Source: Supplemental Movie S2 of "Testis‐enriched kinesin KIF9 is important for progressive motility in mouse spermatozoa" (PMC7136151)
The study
KIF9 is a kinesin expressed strongly in mouse testis. The authors mutated Kif9 in mice with CRISPR/Cas9 and examined male fertility and sperm motility. The allele used here is a 16 bp deletion in exon 2, which causes a frameshift and a premature stop codon.

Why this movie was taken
It is one of a pair, made to compare sperm of homozygous mutant males (Kif9 -16/-16, this movie) with sperm of heterozygous control males (Kif9 -16/WT, Movie S1). Live spermatozoa from the cauda epididymis were filmed after 2 hours in TYH medium. Single panel, greyscale, sperm bright on a dark background; no fluorescent marker is mentioned for this movie. Recorded at 50 frames per second and played at 25 (half speed); 150 frames, so about 3 s of real time. No scale bar or clock; scale not known. If the file order is misleading, this could be the control movie instead.

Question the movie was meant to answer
How do spermatozoa from homozygous Kif9-mutant males move, individually and as a population?

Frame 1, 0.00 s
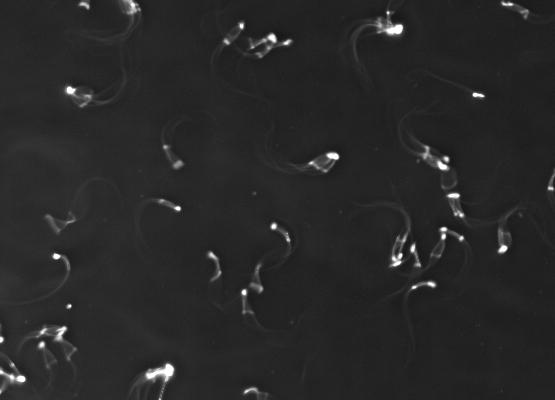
These are mouse spermatozoa, each with a hooked head, a mitochondria-packed midpiece and a long principal piece. Dynein arms slide the nine outer microtubule doublets of the axoneme against one another, and the structure converts this sliding into travelling bends. The central pair and radial spokes help coordinate which dyneins act when. KIF9 probably belongs to this control system: its *Chlamydomonas* relative, KLP1, forms arrays on one of the two central-pair microtubules, and its knockdown hampers flagellar motility (PMC9113940). Two hours in TYH normally supports capacitation, when many sperm develop the deep, asymmetric bends of hyperactivation. The movie asks whether sperm presumed to lack functional KIF9 can still generate bends, and whether those bends carry them forward.

Roughly half of the two dozen or more swimming units look like single sperm. The rest show several tails or midpieces meeting at one head region, so they are probably agglutinated. They point in many directions, with no shared heading. Many flagella hold a C-shaped arc, suggesting strong bending to one side, though one frame cannot separate a fixed curve from a phase of the beat. Several midpieces appear as filled fans, probably because they swung during the exposure, so at least some axonemes seem active. One sperm has a nearly straight tail and a compact head, perhaps seen edge-on. Progress cannot yet be judged.

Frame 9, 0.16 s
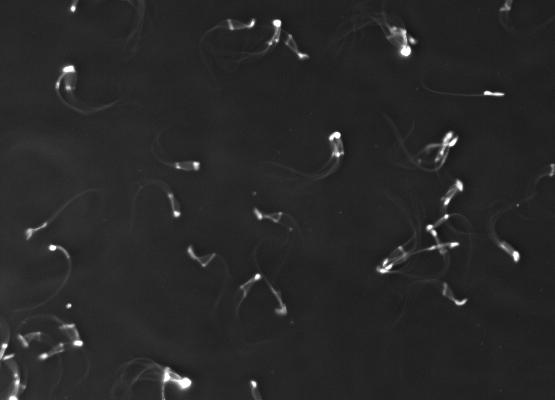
The axonemes are actively bending, so if these are mutant sperm, dynein sliding and bend formation do not strictly require KIF9. Heads and midpieces swing from side to side, and fixed curvature cannot explain every C-shape in the opening frame. The sperm with the open arc near the debris speck straightens its midpiece at about 0.08–0.10 s, then re-forms almost the same arc by 0.14 s. Its head gains little ground, as though its strokes largely cancel.

Others both turn and shift. The isolated central sperm rotates its head end while its distal tail stays curved to one side, and several sperm advance by half to most of a midpiece length. The nearly straight sperm also moves headfirst, so it was not inert; it was probably seen edge-on. One-sided bending probably accounts for the turning, but it could reflect hyperactivation as easily as defective central-pair control. Net progress needs more beats to judge.

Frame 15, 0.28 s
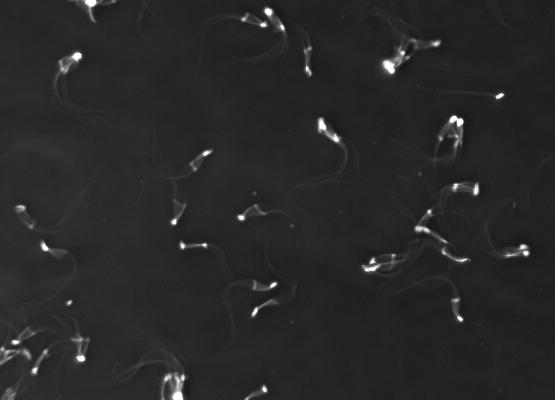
The axonemes are cycling through repeated bends, but in some the two halves of the beat are unequal. The sperm near the debris speck returns each time to the same C-shape: its midpiece swings partly out of it at 0.18–0.20 s and more fully at 0.28 s, after the earlier swing at 0.08–0.10 s. Its swings are therefore about 0.1 s apart, and the bend to one side always dominates. Dyneins favouring that bend probably stay in control, with only a brief switch to the other side. Capacitation or disturbed central-pair signalling could each cause this.

Elsewhere, beating produces turning mixed with modest advance. The central sperm rotates counterclockwise while its tail keeps the same curvature, whereas the sperm above the arc-holder swings clockwise. Opposite turns may simply mean that these flat-headed cells lie on opposite faces: mouse sperm that do not roll circle counterclockwise with one cheek uppermost and clockwise with the other (PMC4354980). The edge-on sperm flexes its neck and midpiece near 0.18–0.20 s but then hardly advances, perhaps because its beat plane is tilted out of view.

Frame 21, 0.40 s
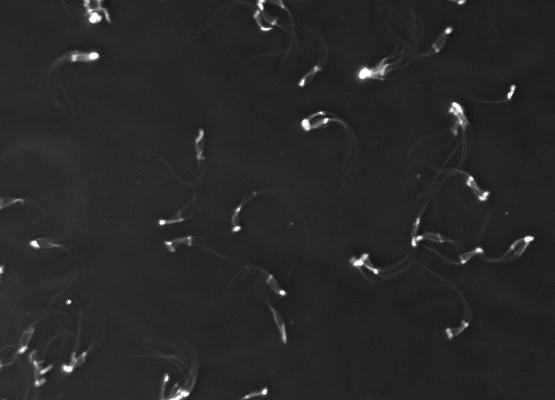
Some spermatozoa are beating while joined at their heads, so their axonemes partly work against one another. In the pair sharing one head region, the midpieces keep a V-shape and turn counterclockwise together with little headway. In the cluster above them, several tails fan from one near-stationary apex by 0.34–0.38 s. Such agglutination is common in mouse sperm preparations and is no evidence of a KIF9 defect.

Free cells show what single axonemes can do: the lower sperm of the close central pair curls its front end into a deep C by 0.36 s, then straightens by 0.40 s, turned counterclockwise with its head displaced. The arc-holder straightens its midpiece again near 0.32–0.34 s, only about 0.06 s after its last swing, so its rhythm of roughly 0.1 s is not regular. The edge-on sperm now bends sharply at its front, supporting a tilted or rolling beat plane. Hyperactivation could explain these deep bends without any motor defect.

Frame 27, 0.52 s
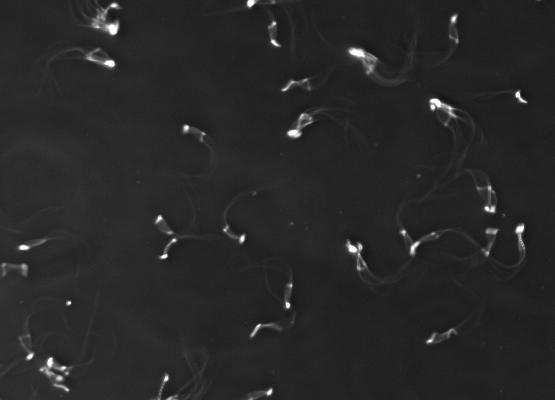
Several axonemes show both halves of the beat, so any asymmetry is not a lock into one bend. The edge-on sperm carries its front end from one side of its nearly straight tail, through alignment at about 0.46 s, to the other side by 0.52 s, so opposing dynein sets probably take turns. The lower sperm of the close central pair swings back clockwise, so the counterclockwise turn I noted earlier was partly a beat phase. The arc-holder swings quickly at 0.44 s, then closes into a tighter C by 0.52 s with little headway.

Joined sperm can travel too: the cluster I called near-stationary and another to its right each shift headfirst by most of a midpiece length, as their tails sweep largely together. Linked flagella therefore do not simply cancel. Some free cells advance similarly, but 0.12 s is too short to separate lasting progress from head swing, or to distinguish a KIF9 defect from hyperactivation.

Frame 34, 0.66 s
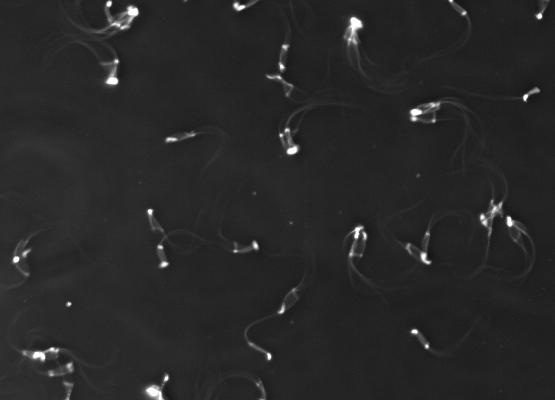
Several axonemes repeat slow, deep bends, and their beating now gives more sustained headway. The edge-on sperm carries its front end back through alignment at about 0.60 s, roughly 0.14 s after the last alignment, and bends to the opposite side by 0.66 s. The lower sperm of the central pair straightens at 0.54 s, swings its head counterclockwise by 0.60 s and re-forms a deep C by 0.66 s, about 0.3 s after its last. Both suggest roughly 3–4 beats per second, with alternating dynein sets producing large bends. Hyperactivated mouse sperm can also beat slowly and deeply, so this rhythm does not identify a KIF9 defect.

The two travelling clusters continue headfirst, so their earlier advance was not merely head swing. One free sperm moves steadily enough to carry its head out of the field, while the arc-holder gains a fraction of a midpiece length as it turns. Progress therefore varies between cells, but impairment cannot be judged without the heterozygous control.

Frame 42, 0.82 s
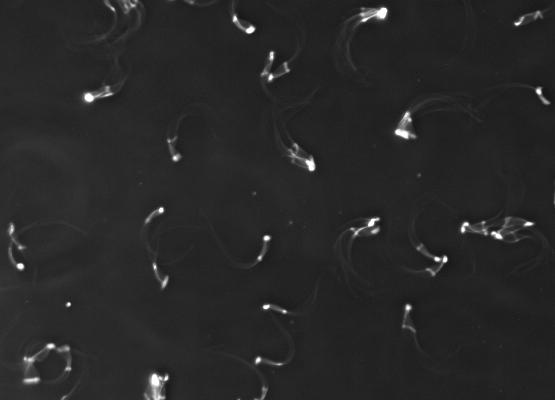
The axonemes can make deep bends in both directions, about half a beat apart. The lower sperm of the close central pair, a deep C at 0.66 s, straightens its midpiece by 0.68 s and has formed a deep curve to the opposite side by 0.82 s. The edge-on sperm realigns its front end at about 0.76 s, 0.16 s after its last alignment, then crosses over. Both fit a full cycle near 0.3 s, strengthening the estimate of 3–4 beats per second for these two cells and showing that opposing dynein sets still switch dominance without KIF9, if these are mutants. Both also keep nearly straight paths, probably because alternate bends to left and right cancel their turning.

The joined groups turn as they travel. Several shift headfirst by about a midpiece length, but some veer clockwise and others counterclockwise, each with its tails swept into a shared arc. The V-shaped pair again turns counterclockwise, now with a modest shift. Unequal average bending probably curves their paths and limits straight-line progress; agglutination or hyperactivation could explain this without a motor defect.

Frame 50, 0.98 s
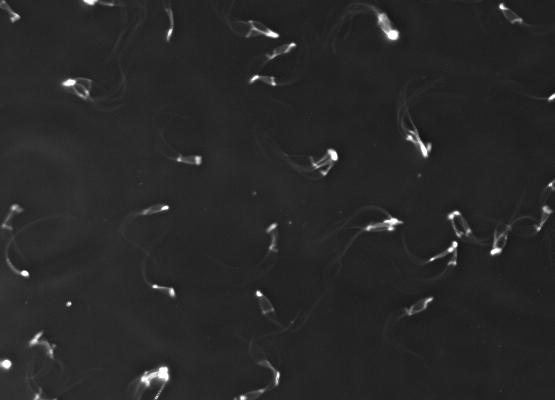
Flagella in the joined groups bend in step, then out of step, so agglutination couples their axonemes only loosely. In the group just above the field centre, the midpieces draw into a compact bundle by about 0.90–0.92 s and fan apart by 0.98 s while their shared heads turn counterclockwise. In the cluster left of the V-shaped pair, one tail now arcs to the opposite side from its neighbour, although both swept the same way at 0.82 s. Each axoneme probably keeps its own dynein switching, with shared heads and fluid drag bringing beats temporarily into phase.

The lower sperm of the close central pair swings its front end counterclockwise again, reversing its bend by about 0.96 s, roughly 0.3 s after its 0.66 s bend. This third matching interval supports 3–4 beats per second in this cell, which has swum almost straight. The free sperm below the V-pair behaves differently: its front end yaws with the beat, but its heading goes on clockwise by roughly 70°, nearly completing one circle since the start. The clusters also gain ground along curved paths, leaving any KIF9 effect unresolved.

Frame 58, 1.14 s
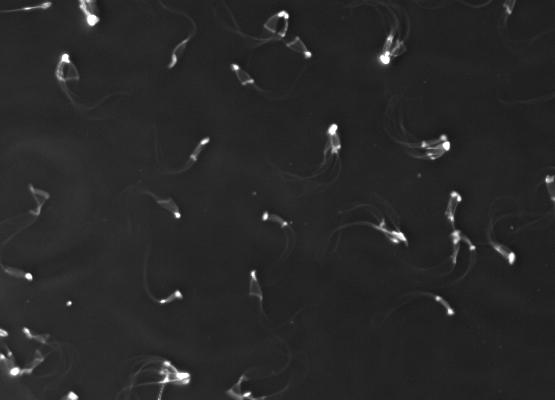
The joined sperm hold a consistent turning bias over several bends, so their curved paths probably come from a lasting asymmetry in average flagellar bending, not beat-by-beat yaw. The group just above the field centre turns counterclockwise again by roughly 60° while its heads advance. The V-shaped pair also keeps its counterclockwise sense, its two midpieces swinging round their shared heads. Other groups turn clockwise, including one near the upper left, by about 90°, so the bias has no common handedness.

Phase coupling within groups remains brief. The midpieces of the group above centre close up at 1.06 s, spread by 1.08–1.12 s and close again at 1.14 s. Unequal beats sharing one anchor could do this, perhaps faster than the 3–4 per second I measured, which should not be taken as a population rate. The free sperm below the V-pair swings clockwise again but ends headfirst of its start, so its yaw accompanies some progress. Neither behaviour singles out a KIF9 defect.

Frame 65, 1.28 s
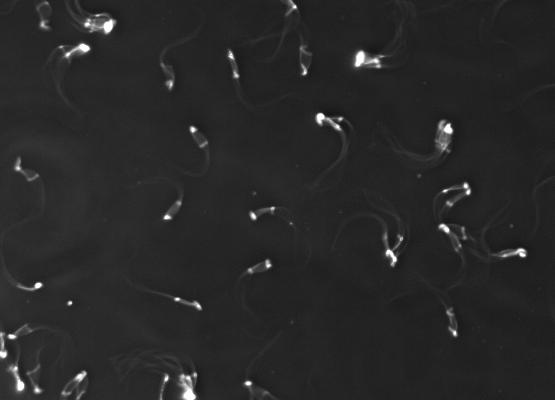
Joined sperm continue to turn in their own sense, so each group's average flagellar asymmetry outlasts another round of beats. The group above the field centre rotates further counterclockwise with its heads leading, while the upper-left group goes on clockwise, by roughly 70°. The V-shaped pair and the pair directly above it turn in opposite senses, which argues against shared fluid drift. Rotation is not always smooth: the right-hand group points sideways until 1.26 s, then swings upright by 1.28 s, probably when several flagella switch bend together.

The pair above the V-pair spreads its midpieces at 1.18–1.20 s, draws them together by 1.24 s and spreads them again by 1.26–1.28 s. Repeats under 0.1 s again suggest some axonemes switch faster than 3–4 beats per second. The free sperm below shifts headfirst by nearly a midpiece length, so single cells also progress. Hyperactivation remains as plausible a cause as KIF9 loss.

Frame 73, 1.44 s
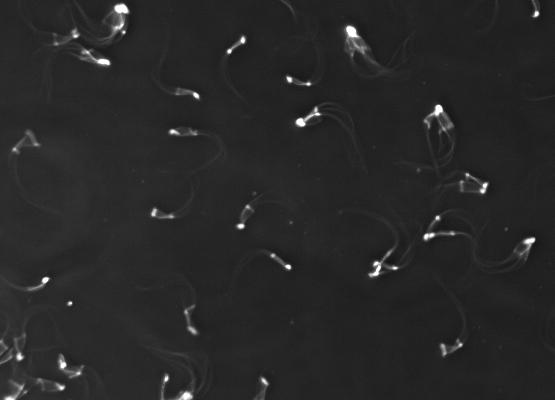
The lone sperm show the same curving progress as the joined groups, so lasting asymmetry in the beat does not depend on agglutination. Several free cells swing their head ends by roughly 50–90° and gain about half to a full midpiece length. Some turn clockwise and their neighbours counterclockwise, although part of each swing may still be yaw within one beat. The free sperm below the V-shaped pair turns another 50° or so clockwise.

Two swimmers break their pattern. A lone sperm in the lower left part of the field, which had circled counterclockwise until about 1.2 s, now veers clockwise while its tail loses its old arc and bends across to the other side. In the right-hand group, which had turned counterclockwise by more than a full circle since the start, the turning stalls: its tails mostly sweep together until about 1.38 s, then one midpiece splays away by 1.42 s, probably because its dyneins now favour the other side. The groups above the field centre and near the upper edge keep their counterclockwise and clockwise turns.

A circling sense is therefore lasting but not permanent. Rolling onto the other face, or a switch of bend bias, could each reverse it.

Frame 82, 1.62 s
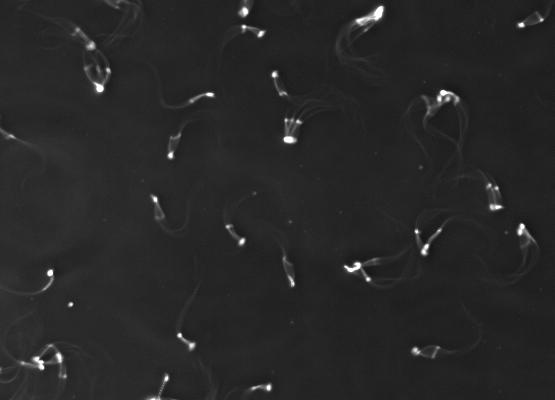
The right-hand group begins to reverse its turn, one flagellum at a time. Its midpieces start as a narrow fan, then bend outward on opposite sides until two lie almost at right angles to the group's heading by 1.60 s. One tail already arcs on the opposite side from before, while others keep the old curve. The group gains most of a midpiece length and swings about 40° clockwise after its long counterclockwise run, probably because the sideways forces nearly cancel before the new side wins. Where tails share one arc, the imbalance remains: the group above the field centre turns another 60° or so counterclockwise, ending with three parallel midpieces, and the pair above the V-shaped pair turns about as far clockwise.

The lone sperm at lower left resumes counterclockwise turning by the end of the interval, so its own reversal was brief. Other lone cells keep circling; the one below the V-shaped pair advances nearly a midpiece length but also turns about 60° clockwise. Another swings its front end across and back in about 0.18 s, faster than the 0.3 s cycle measured earlier, so beat rate varies between cells. The arc-holder barely advances. Thrust is clearly present, but a KIF9 effect remains unresolved.

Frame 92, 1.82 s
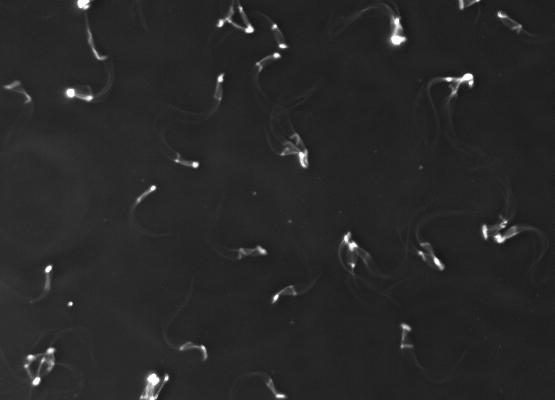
The right-hand group completes a change of handedness. At 1.62–1.68 s its flagella bend to opposite sides of the shared heads. By 1.76–1.82 s the midpieces have gathered on one side and the group has turned clockwise by roughly 60°, having circled counterclockwise for the first 1.3 s. Its heading probably depends on which way most of its axonemes bend at once, and that balance has now tipped over. In other mouse sperm, a roll onto the opposite cheek reverses the circling sense (PMC4354980); whether these cells rolled or changed their bend bias cannot be seen here.

Curved paths can also bring sperm together. Near the right edge, a joined group turns clockwise while its neighbour turns counterclockwise. Their heads come close by about 1.72 s and stay there, though overlap in projection cannot show adhesion.

The arc-holder keeps its curve until at least 1.78 s, then straightens its midpiece by 1.82 s. Its head barely shifts during this hold. Since the start, though, it has been carried most of the way round a small counterclockwise circle, so its slow travel follows its slow beat and need not mean sticking. The free sperm at lower right turns about 75° clockwise while advancing roughly a midpiece length.

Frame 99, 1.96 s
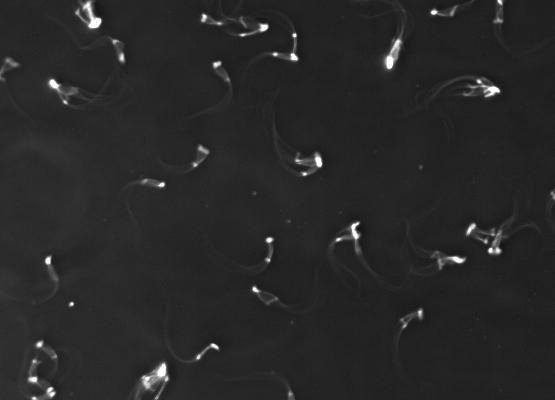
The right-hand group now swims its new, clockwise circle, because all its tails trail on the same side again. Its midpieces diverge at 1.82–1.86 s, lie nearly parallel by 1.92–1.94 s, then separate slightly at 1.96 s, while the group moves headfirst by roughly a midpiece length and turns about 45° clockwise. When dyneins in neighbouring axonemes happen to bend their tails together, more of the thrust probably points forward.

The two groups near the right edge now draw their heads apart, one moving on while the other turns counterclockwise, although their midpieces still overlap. Their earlier closeness was therefore probably a crossing, not lasting head adhesion. The group above the field centre keeps turning counterclockwise, by about 45°.

The arc-holder re-forms its C by 1.84 s, swings near 1.92 s and bends again, gaining a fraction of a midpiece, so firm sticking is unlikely. Lone sperm still veer both ways while advancing. This active but curved swimming cannot by itself separate KIF9 loss from hyperactivation.

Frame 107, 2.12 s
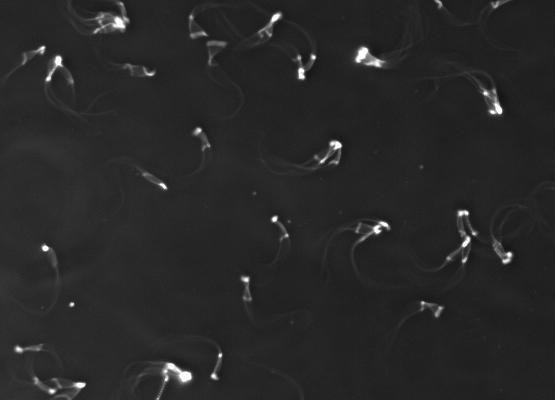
The axonemes keep powering vigorous but looping swimming, and several turns have outlasted any single beat. The group above the field centre rotates another 50° or so counterclockwise. The right-hand group swings from sideways to nearly downward, clockwise by about 60°, while its midpieces repeatedly spread and close. The joined group just right of centre also turns clockwise, by roughly 50–70°, advancing about a midpiece length. The free sperm at lower right makes a further clockwise turn.

Beating within these paths is quicker than the turning. The lower of the two circling sperm near the centre stands upright at about 2.02 s, tilts by 2.04–2.06 s and is upright again by 2.10 s. It is not the straight swimmer that earlier held the lower place there, which left the field at about 1 s, so the slow beat of 3–4 per second measured in that cell need not apply here. The circling cells reverse their midpieces faster, at a rate 50 frames per second may undersample. Average bend asymmetry probably sets heading while rapid dynein switching supplies thrust.

Near the right edge, another joined pair swims up against a group's midpieces, probably another crossing.

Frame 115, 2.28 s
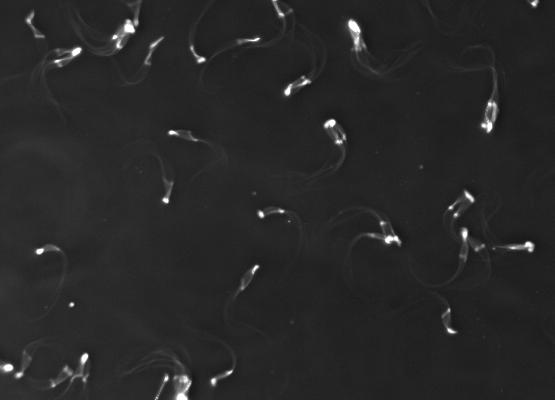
The joined sperm go on circling, each group in its own direction, so uneven average bending still sets their paths while faster beating drives them. The group above the field centre turns another 60° or so counterclockwise. It is the same group throughout and makes roughly one circle per second. Its midpieces spread at 2.12 s, close by 2.18 s, spread at 2.20–2.22 s and close by 2.26 s. This rhythm of about 0.1 s again suggests some dyneins switch sides well above 3–4 times per second. The large group near the top turns clockwise by a similar amount, and advances headfirst by about a midpiece length.

Near the right edge, the joined pair pulls clear of the midpieces beside it by 2.28 s, supporting a crossing without lasting adhesion. The arc-holder moves another 30° or so round its own small counterclockwise circle, which it has now closed once in about 2 s, half the rate of most other circlers. Circling could reflect hyperactivation or KIF9 loss.

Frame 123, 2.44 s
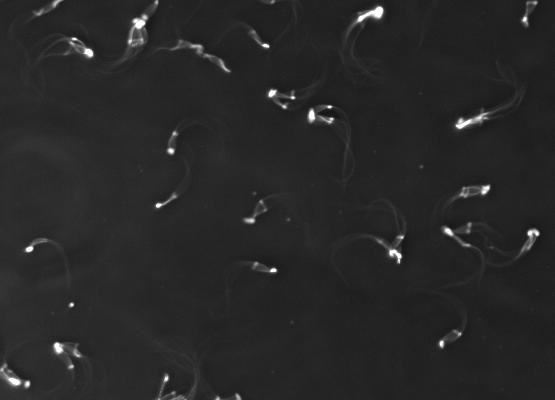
The right-hand group keeps turning clockwise, by roughly 60–70° from nearly downward to sideways, and its heads advance about a midpiece length. It has held this sense since about 1.5 s, after circling counterclockwise for the first 1.3 s, so each sense lasts many beats but can be exchanged for the other. Its midpieces splay at 2.30–2.38 s and gather into a tight bundle by 2.44 s, so fast changes in step ride on a lasting average bend asymmetry.

The group above the field centre turns another 60° or so counterclockwise, which fits about one circle per second. Its midpieces spread by 2.36 s, close at 2.38 s and reopen by 2.42 s, again suggesting quick dynein switching.

Lone cells follow the same pattern. Of two neighbours left of centre, the upper turns about 70–90° counterclockwise, with a brief backswing at 2.36 s, and the lower turns clockwise. Such circling fits either hyperactivation or KIF9 loss.

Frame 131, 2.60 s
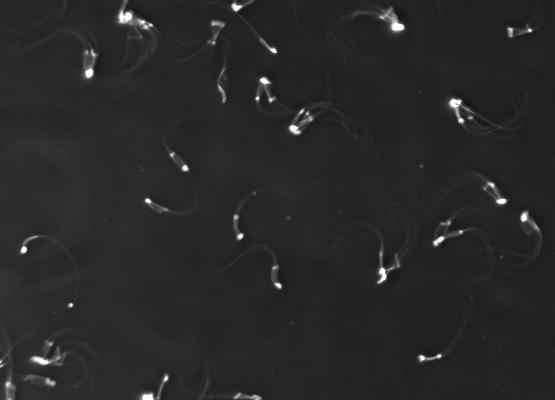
The axonemes keep steering most sperm in their own direction while beating much faster than they turn. The free sperm at lower right has its midpiece aligned with its tail at 2.52 s, swung clockwise at 2.54 s, aligned again at 2.58 s and swung again at 2.60 s, although there are too few frames per beat to fix a rate. This cell, which had made more than two clockwise circles, now stops turning and heads out of its circle as its tail straightens, so its bend bias is weakening.

The right-hand group turns another 60–70° clockwise, its midpieces splaying at 2.46 s and gathering by 2.54 s. The group above the field centre turns about 50° counterclockwise, and the pair beside it turns clockwise. Such opposite circling among neighbours again favours lasting bend asymmetry over fluid drift.

The arc-holder straightens its midpiece by 2.54 s and re-forms its C by 2.58 s with little advance. Its tail passes near the stationary speck, but its head has travelled a full circle, so that contact is probably overlap and not a tether. Active but circling sperm remain compatible with hyperactivation or KIF9 loss.

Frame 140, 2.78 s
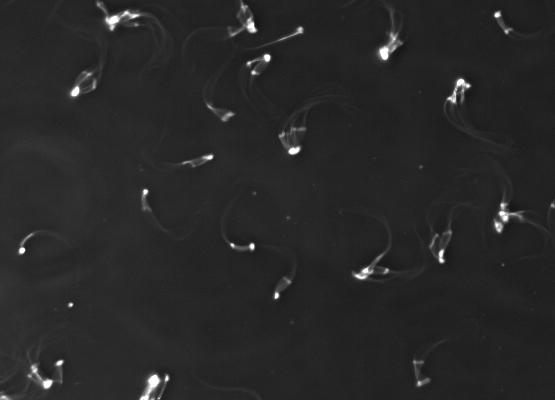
Each sperm turns toward the inside of its own tail's curve, which ties the circling directly to bend asymmetry along the flagellum. The free sperm at lower right shows this most clearly: its tail, nearly straight at 2.60–2.66 s, arcs to the other side by about 2.72 s, and the cell that had circled clockwise for some 2.4 s now turns counterclockwise. It may have rolled onto its other face, which reverses circling in mouse sperm (PMC4354980), or switched its bend bias. The two circling sperm near the centre turn about 60° in opposite senses, with tails curved oppositely.

The group above the field centre turns about 55° counterclockwise and advances roughly a midpiece length. Its midpieces spread from a narrow pair at 2.64 s to a wide fan by 2.72 s, yet the tails behind share one arc. Dyneins probably keep switching near the head while the mean curve behind acts like a rudder.

The arc-holder holds its C from about 2.64 s, and its circling almost stops with it, so turning here depends on active beating. Near the right edge, two joined groups meet head to head by 2.72 s; adhesion is unproven.

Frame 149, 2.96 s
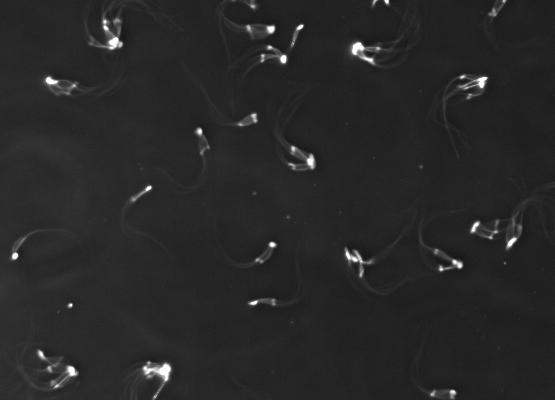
Bend asymmetry keeps steering most sperm in circles to the end. The right-hand group turns another 55–70° clockwise, the group above the field centre about 45° counterclockwise, and the two circling sperm near the centre still turn in opposite senses. The free sperm at lower right goes on counterclockwise, so its reversal has outlasted several beats. Each turns toward the inside of its tail's curve.

Several free sperm with one visible tail show a doubled midpiece, as in the upper of the two neighbours left of centre at 2.88–2.96 s. Its midpiece probably swings across within one exposure, so dyneins in these circling cells switch faster than this frame rate resolves. The 3–4 beats per second measured earlier belongs to two straight swimmers that bent deeply to both sides, not to the population. Some doubled midpieces counted as joined sperm may be single cells.

Near the right edge, the heads that met draw apart by 2.96 s, so that was a crossing. The arc-holder releases near 2.90–2.92 s, re-forms its curve and gains little.

If these are mutants, losing KIF9 leaves beating and thrust intact. In the companion movie of heterozygous sperm, most tracked cells cover similar path lengths but wander forward, and few keep circling one way, so this circling exceeds the control under the same conditions.

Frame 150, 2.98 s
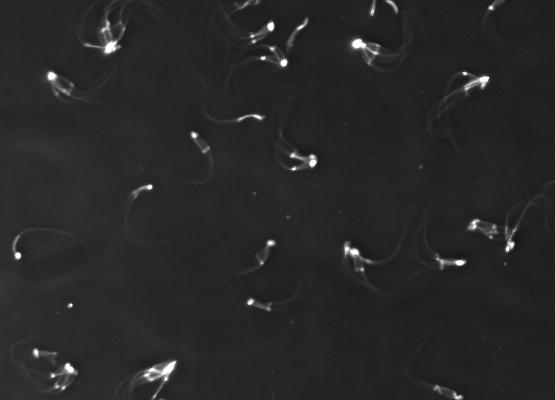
Within this single frame step the axonemes swing their midpieces through much of a stroke while the cells' headings barely change, so fast beating and slow circling run on separate timescales. The upper of the two neighbours left of centre shows it best: its midpiece is a doubled blade at 2.96 s and one sharp, gently S-shaped line at 2.98 s. That confirms a single flagellum, probably blurred by rapid swinging and then caught near a pause, although rolling to an edge-on view could contribute. The arc-holder's midpiece likewise resolves into one C.

In the group above the field centre, the broad midpieces narrow to two and two heads become distinct. At least three midpieces, with separate tails behind them, were visible at several earlier moments (1.50, 1.80 and 1.90 s), so a third sperm is probably overlapped here.

If these are mutants, KIF9 is not essential for rapid bend reversal. What they lack, compared with the heterozygous movie, is forward progress, probably because one-sided bending is not balanced by rolling or by alternate bends.

